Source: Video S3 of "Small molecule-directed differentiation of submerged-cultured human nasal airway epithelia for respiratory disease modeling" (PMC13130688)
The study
The authors take basal cells from human nasal brushings, differentiate them under medium on ordinary plastic with the Notch-pathway inhibitor DAPT and the BMP inhibitor DMH1, and compare these cultures with air-liquid interface cultures, including cells from people with primary ciliary dyskinesia (PCD), an inherited disorder of airway cilia.

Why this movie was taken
It belongs to a set of high-speed recordings of healthy and PCD cultures. This one should be a submerged-differentiated culture from a PCD subject with DNAH5 mutations. It is a single greyscale panel with a bright-field appearance and no fluorescent marker visible. The methods give a 40x objective, a 37°C chamber and at least 200 frames per second. The printed clock runs from 0 to 2.518 s. Scale bar 50 µm.

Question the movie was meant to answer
Is there any ciliary movement in this culture, and if so, where in the field and with what rhythm?

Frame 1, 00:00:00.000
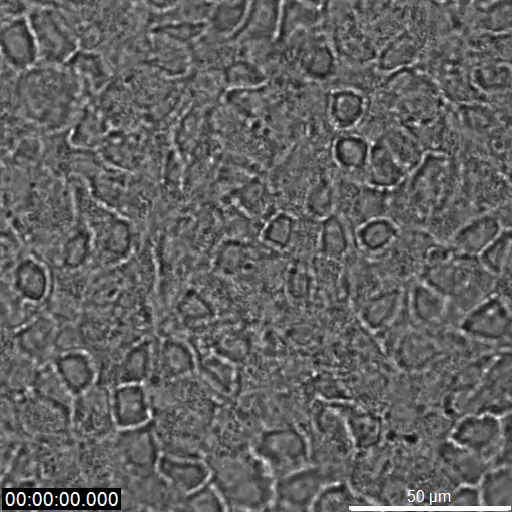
This is a confluent sheet of human nasal epithelium seen through its apical surface, grown from basal cells that differentiate into multiciliated and secretory cells. DAPT blocks Notch signalling, which normally holds cells back from the multiciliated fate, so the culture should be pushed toward making cilia. A healthy multiciliated cell carries hundreds of motile cilia, whose dynein arms slide the microtubule doublets to make them bend, typically around ten times a second at 37°C. DNAH5 encodes a heavy chain of the outer dynein arms, which supply much of that force; in other PCD studies, its loss leaves cilia immotile or faintly twitching. The 2.5 s recording would span tens of normal beats, so it tests whether this subject's cilia retain any motion.

At the start, the epithelium is a closed mosaic without obvious gaps. Compact polygonal cells, roughly 10 µm across with sharply refracting borders, sit among broader cells with fainter edges and finely granular surfaces. Those granular areas could be cilia seen end-on, but microvilli, secretory granules or mucus would look similar, and unlabelled contrast cannot assign cell types. One still frame cannot separate beating from immotile cilia; rhythmic change confined to particular cell surfaces would.

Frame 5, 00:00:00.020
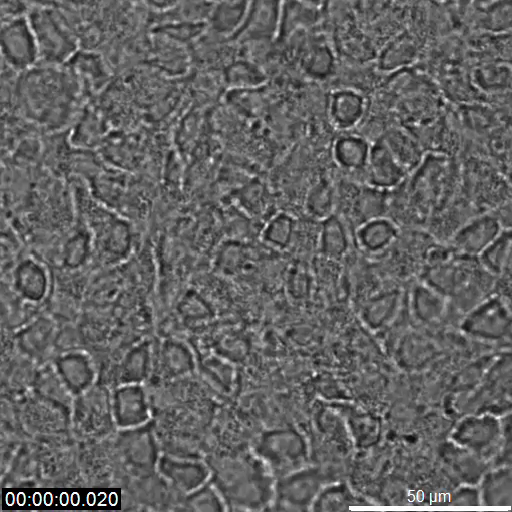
The epithelium shows no resolvable ciliary stroke in these first 20 ms. Cell borders, the granular surfaces and the small dark bodies beside the compact cells all hold their positions, and the faint texture changes on the granular areas are no larger than flicker between successive 5 ms frames.

This covers only about a fifth of a 10 Hz beat. Even so, in healthy airway cilia a fast effective stroke can carry the tips several micrometres in that time, and many cells beating at different phases should disturb some surfaces. The stillness therefore argues against vigorous, widespread beating, as expected if outer dynein arms are missing and the remaining inner arms cannot drive a full bend. It does not exclude slow or small twitches, or cilia caught between strokes, and surfaces without cilia would look equally quiet.

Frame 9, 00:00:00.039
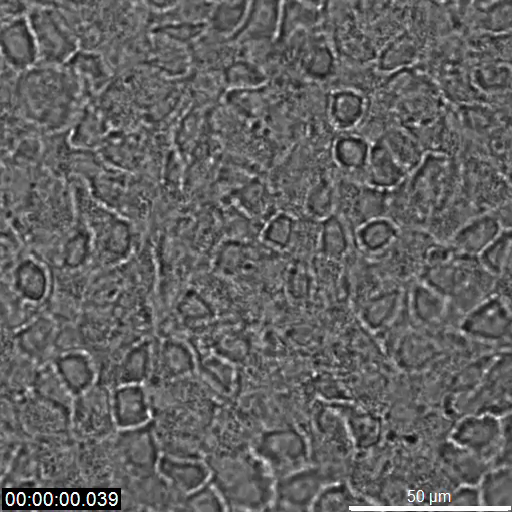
The epithelium remains still for another 20 ms, with no cell surface showing a stroke that stands out from frame-to-frame flicker. Borders, granular apical surfaces and the paired dark bodies near the compact cells keep their places.

The record now spans about 40% of a 10 Hz beat, long enough for most normally beating cilia to pass through much of an effective or recovery stroke. A shared pause between strokes is therefore a less likely explanation for the quiet. What remains is cilia that cannot bend appreciably, probably because DNAH5 loss removes outer-arm force, or surfaces that carry few cilia or whose cilia lie out of focus. A slow or occasional twitch would still need a longer record. The unmoved dark bodies say little about fluid transport: they may be fixed to or inside cells, and even a flow of 50 µm/s would carry a free particle only 1 µm in this interval.

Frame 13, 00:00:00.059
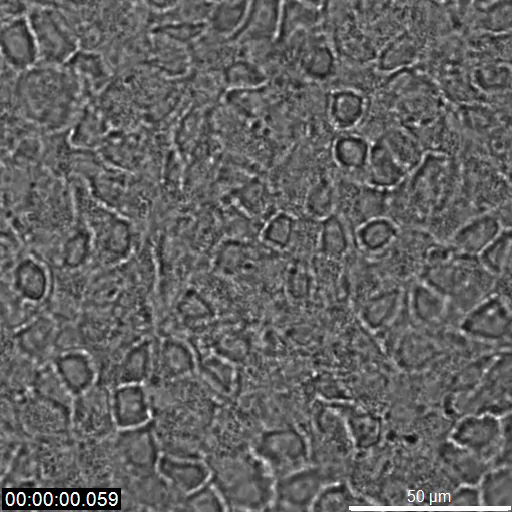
The epithelium still shows no ciliary stroke. Around the wedge-shaped cells and on the granular surfaces beside them, cell outlines and the coarser dark grains hold their places, and the finer texture changes only as much as flicker between neighbouring frames.

The record now covers about 60% of a 10 Hz beat, so normally beating cilia on these surfaces should have passed through most of their cycle and repeatedly rearranged that grain. If the grains are ciliary tips, they are held nearly stationary, which would fit outer-arm loss leaving too little dynein force to bend the axoneme. If they are microvilli or granules, their stillness says nothing about cilia. The quiet therefore weighs further against ordinary beating here, but a twitch at one or two per second could still fall entirely outside this window.

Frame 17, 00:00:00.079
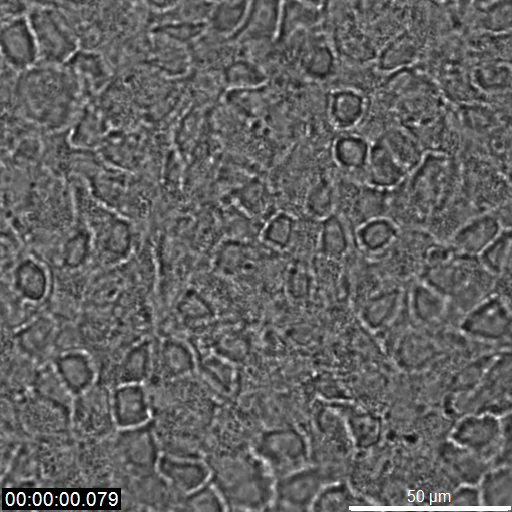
The epithelium stays motionless for another 20 ms, with no surface showing a stroke. The stillness includes the feathered end of the long straight border between the broad cells, where a few short spurs project and cilia seen partly from the side would be easier to recognise than end-on grain. The spurs keep their spacing and tilt, and the granular surfaces around them change only as much as flicker.

If the spurs are ciliary, they are held in a fixed posture. That would fit a DNAH5 defect, in which axonemes are built but lack outer-arm force, better than a failure to make cilia. Two or three spurs are weak evidence, however, and folded membrane or microvilli at the border would look the same. The record now covers about 80% of a 10 Hz beat, so ordinary beating in focus is increasingly unlikely, while slow or rare twitches remain untested.

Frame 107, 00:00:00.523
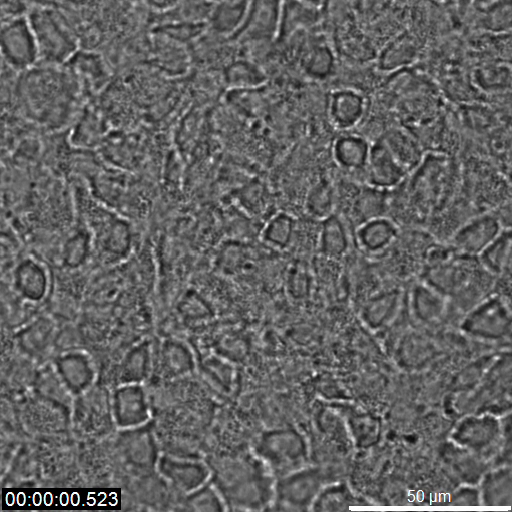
The epithelium shows no rhythmic stroke on any cell surface through the 0.44 s since the last note. The border spurs keep their spacing and tilt, the paired dark bodies stay in place, and the whole field shares only a tremor of about 0.03 µm that has no cellular source. A chance pause between strokes is now very unlikely, and so is a twitch once or twice a second shared by many cells. If cilia are present and in focus, their axonemes are probably too short of outer-arm force to bend visibly.

Two small bodies are moving over this quiet sheet. A pale, soft-edged one about 3 µm across passes over a wedge-shaped cell and has gone about 3 µm, near 7 µm/s. A sharper one about 2 µm across leaves the rim of a cell in the middle of the field and has gone about 1.4 µm in roughly the same direction. They are probably free debris or vesicles in the medium above the cells, carried by slow flow; cargo moved inside cells is the main alternative.

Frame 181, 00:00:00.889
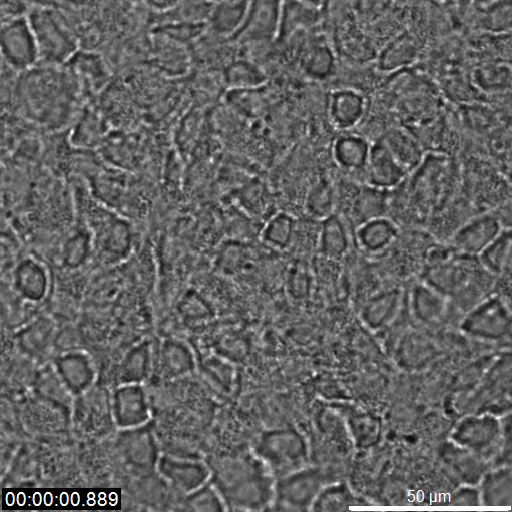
The epithelium remains in the same quiet state 0.37 s later. No cell surface beats or twitches during the interval, and the granular surfaces around the wedge-shaped cells change no more than flicker. This fits DNAH5 loss leaving cilia without enough outer-arm force, but the stillness cannot show that cilia are present; sparse or out-of-focus cilia remain real alternatives to immotile ones.

The fluid above the cells is probably not quite still. The soft-edged body has drifted another 2.6 µm past the wedge-shaped cells, and the sharper one about 1 µm, both on roughly their earlier courses. Each also jitters by about 0.3 µm in a tenth of a second, much as thermal motion would move a body 2–3 µm across in watery fluid. Crowded cytoplasm would hold such a body far more tightly, so both are more likely outside the cells than cargo on microtubules. Neither oscillates at a ciliary rhythm. The paired dark bodies stay put and are probably attached to or inside cells.

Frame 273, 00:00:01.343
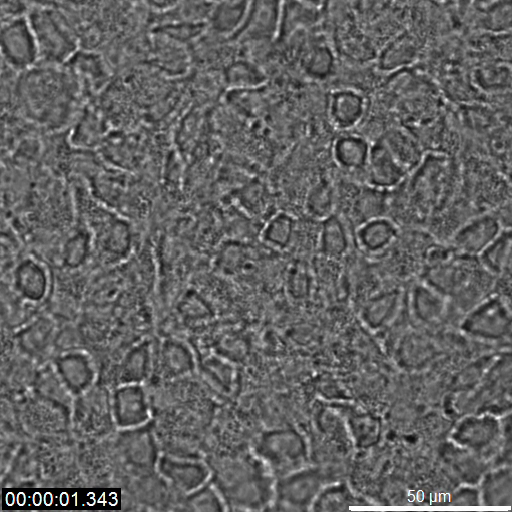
The epithelium is unchanged after another 0.45 s: no cell surface beats or twitches in the interval, and the grain beside the wedge-shaped cells varies only as much as flicker. A steady 10 Hz beat would have run about 13 cycles since the start, so an ordinary rhythm in focused cilia is effectively excluded. Meanwhile the soft-edged body drifts another 2.3 µm and the sharper one about 1 µm, without the back-and-forth sway that a nearby ciliary beat would probably impose.

The result remains consistent with DNAH5 loss, where inner-arm dyneins alone probably cannot bend the axoneme visibly. The study's companion recording that should be the healthy submerged culture looks very different: dozens of separate, cell-sized patches beat at about 20 Hz. The quiet here is therefore not a general limit of submerged culture or of this imaging. Few or out-of-focus cilia, or cilia short of ATP in this particular dish, would still look the same; the closed sheet argues against gross cell death but does not test energy supply.

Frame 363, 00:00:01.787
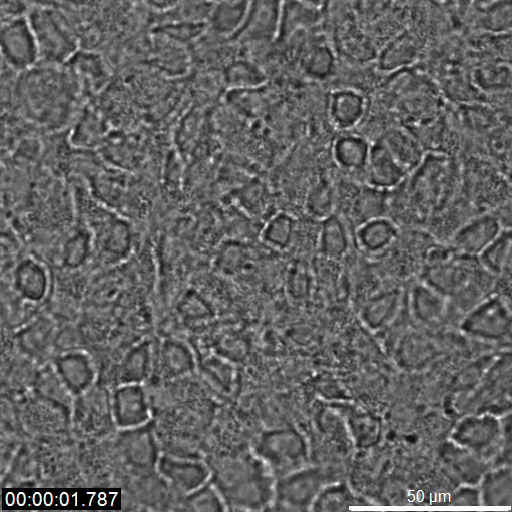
The epithelium stays quiet through another 0.44 s. No cell surface beats or twitches, and the borders, the grain beside the wedge-shaped cells and the paired dark bodies match their earlier state. The only movement is again the two small bodies: the soft-edged one travels about 3 µm and approaches the compact square cell, while the sharper one moves just under 1 µm across a granular surface.

The uniformity is informative. DNAH5 mutations are inherited, so every multiciliated cell here should share the defect, and a field without isolated active cells fits that. Vigorous beating just above or below focus would probably shimmer and would shake or sweep the drifting bodies, yet they keep a slow course with only thermal-like jitter. This makes hidden motile cilia nearby less likely, but immotile, sparse or absent cilia would all look this still. Only a cilia marker or electron microscopy would tell them apart.

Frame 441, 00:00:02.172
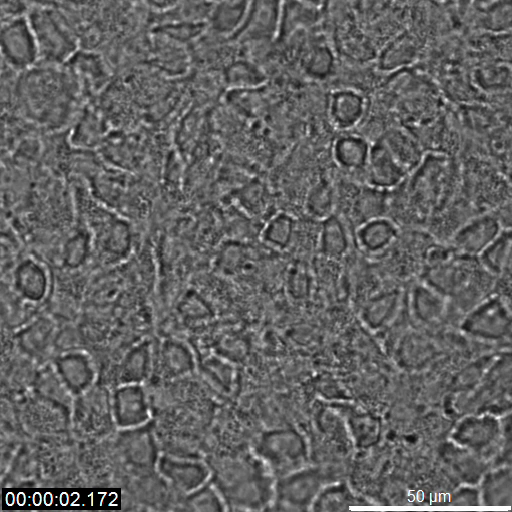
The epithelium stays motionless through another 0.39 s. No cell surface beats or twitches, and the borders, the grain around the wedge-shaped cells and the dark bodies match their state at the last note. No twitch has appeared in 2.17 s of continuous recording, so visible twitching even once a second in a few focused cells is unlikely, leaving only rarer events or bends too small to resolve. If cilia are present, their inner-arm dyneins are probably producing almost no visible bending, consistent with DNAH5 loss.

The soft-edged body moves another 2.4 µm, at about 6 µm/s, and the sharper one about 0.7 µm. Their speed alone does not rule out ciliary drive, because cilia-driven flow over mouse trachea has been measured from about 7–9 µm/s (PMC9080152) to about 40 µm/s (PMC2654158). With no beating cell in view, slow convection or settling in the medium is the simpler cause, although active cilia outside the field could contribute.

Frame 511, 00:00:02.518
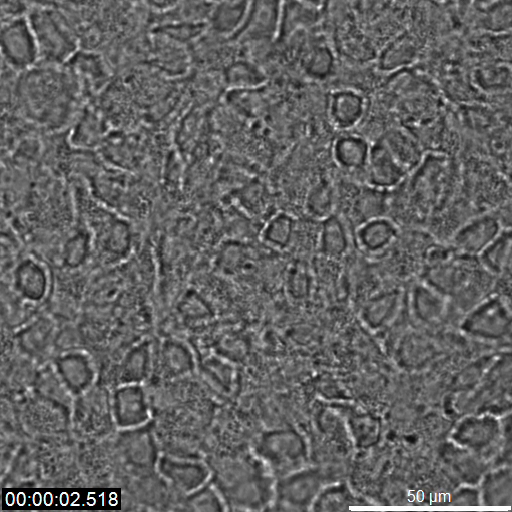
The epithelium ends the recording as it began, with no visible ciliary beat or twitch anywhere in the field and so no rhythm to measure. The grain beside the wedge-shaped cells changes only as much as flicker, and the paired dark bodies have moved by no more than 0.05 µm in 2.5 s. Sustained beating in focus is effectively excluded; bends small enough to be lost in flicker or video compression are not. The two small bodies have now drifted about 15 µm and 5.5 µm in total, roughly the same way. The softer, faster one probably lies further from the cell surface, where slow flow is less held back by the wall.

If cilia cover these surfaces, their inner-arm dyneins are probably producing too little sliding force to bend the axonemes without DNAH5-containing outer arms. On a living nasal surface, such cilia could not move mucus. The movie alone cannot confirm that cause: the genotype is inferred from file order, and sparse or absent cilia would look equally still. Staining for cilia and DNAH5 in this culture would separate these explanations.

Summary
This is a living-culture test of ciliary force. Nasal basal cells, with Notch signalling blocked, should form many multiciliated cells. Their cilia bend when dynein arms slide microtubule doublets, and DNAH5 loss removes much of the outer-arm force.

From 0 to 2.518 s the closed epithelium showed no ciliary stroke or twitch. Cell borders, granular surfaces and paired dark bodies kept their positions; the dark bodies moved by no more than 0.05 µm. A tremor of about 0.03 µm, shared by the whole field, has no cellular source.

Two small bodies did move. One, about 2 µm across, crept 5.5 µm from the rim of a cell in the middle of the field. It crossed the kymograph line on the way, which is why that line brightens near 0.5 s and fades by about 2.2 s. A softer one, about 3 µm across, drifted 15 µm past the wedge-shaped cells at about 6 µm/s. Both went roughly the same way, with thermal-like jitter and no ciliary rhythm, so they are probably debris or vesicles in slowly moving medium above the cells.

If cilia are present, their remaining inner-arm dyneins probably cannot bend them visibly. Absent, sparse or out-of-focus cilia would look the same.

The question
I saw no ciliary movement anywhere in the field, so there is no location or rhythm to report. The answer is clear for visible beating or twitching in focus, in every frame of the recording. The same comparison shows beating in four companion recordings, including dozens of cell-sized patches at about 20 Hz in what should be the healthy submerged culture; a fifth companion shows no beating patch.

The answer is only partial for movements too small to resolve or out of focus, and for twitches rarer than about one in 2.5 s. The movie does not show that immotile cilia are present or that DNAH5 loss caused the stillness; the culture's identity is itself inferred. In other DNAH5-mutant airway cultures, cilia are mostly static (PMC12633737).

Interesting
1. Two bodies drift over a still sheet at about 2 and 6 µm/s, in directions about 30° apart. Their jitter fits particles 2–3 µm across in watery fluid. The faster, blurrier one may be higher above the cells, where flow is less slowed by the surface. I am confident of the drift, but not of its source: convection, settling, or cilia outside the field are possible. Beads at known heights, with and without heating and in a cilia-free dish, would separate these.

2. Paired dark bodies beside a compact cell stayed fixed. They could be granules or attached debris, but also nucleoli, which would place the focus below the ciliary layer and weaken the motility result. The sharper drifting body, probably outside the cells, argues for a focus nearer the apical surface. My confidence is low. DNA and nucleolar staining with a recorded focal series would test this.

3. Compact, sharply refracting cells lie among broader ones, including a rounded granular cell nearly 20 µm across. The contrast in size is clear, but its meaning is not: it could reflect different fates, stretching, or cells starting to leave the sheet. Staining for cilia, mucins, basal-cell markers and tight junctions, with longer recording, would distinguish these.

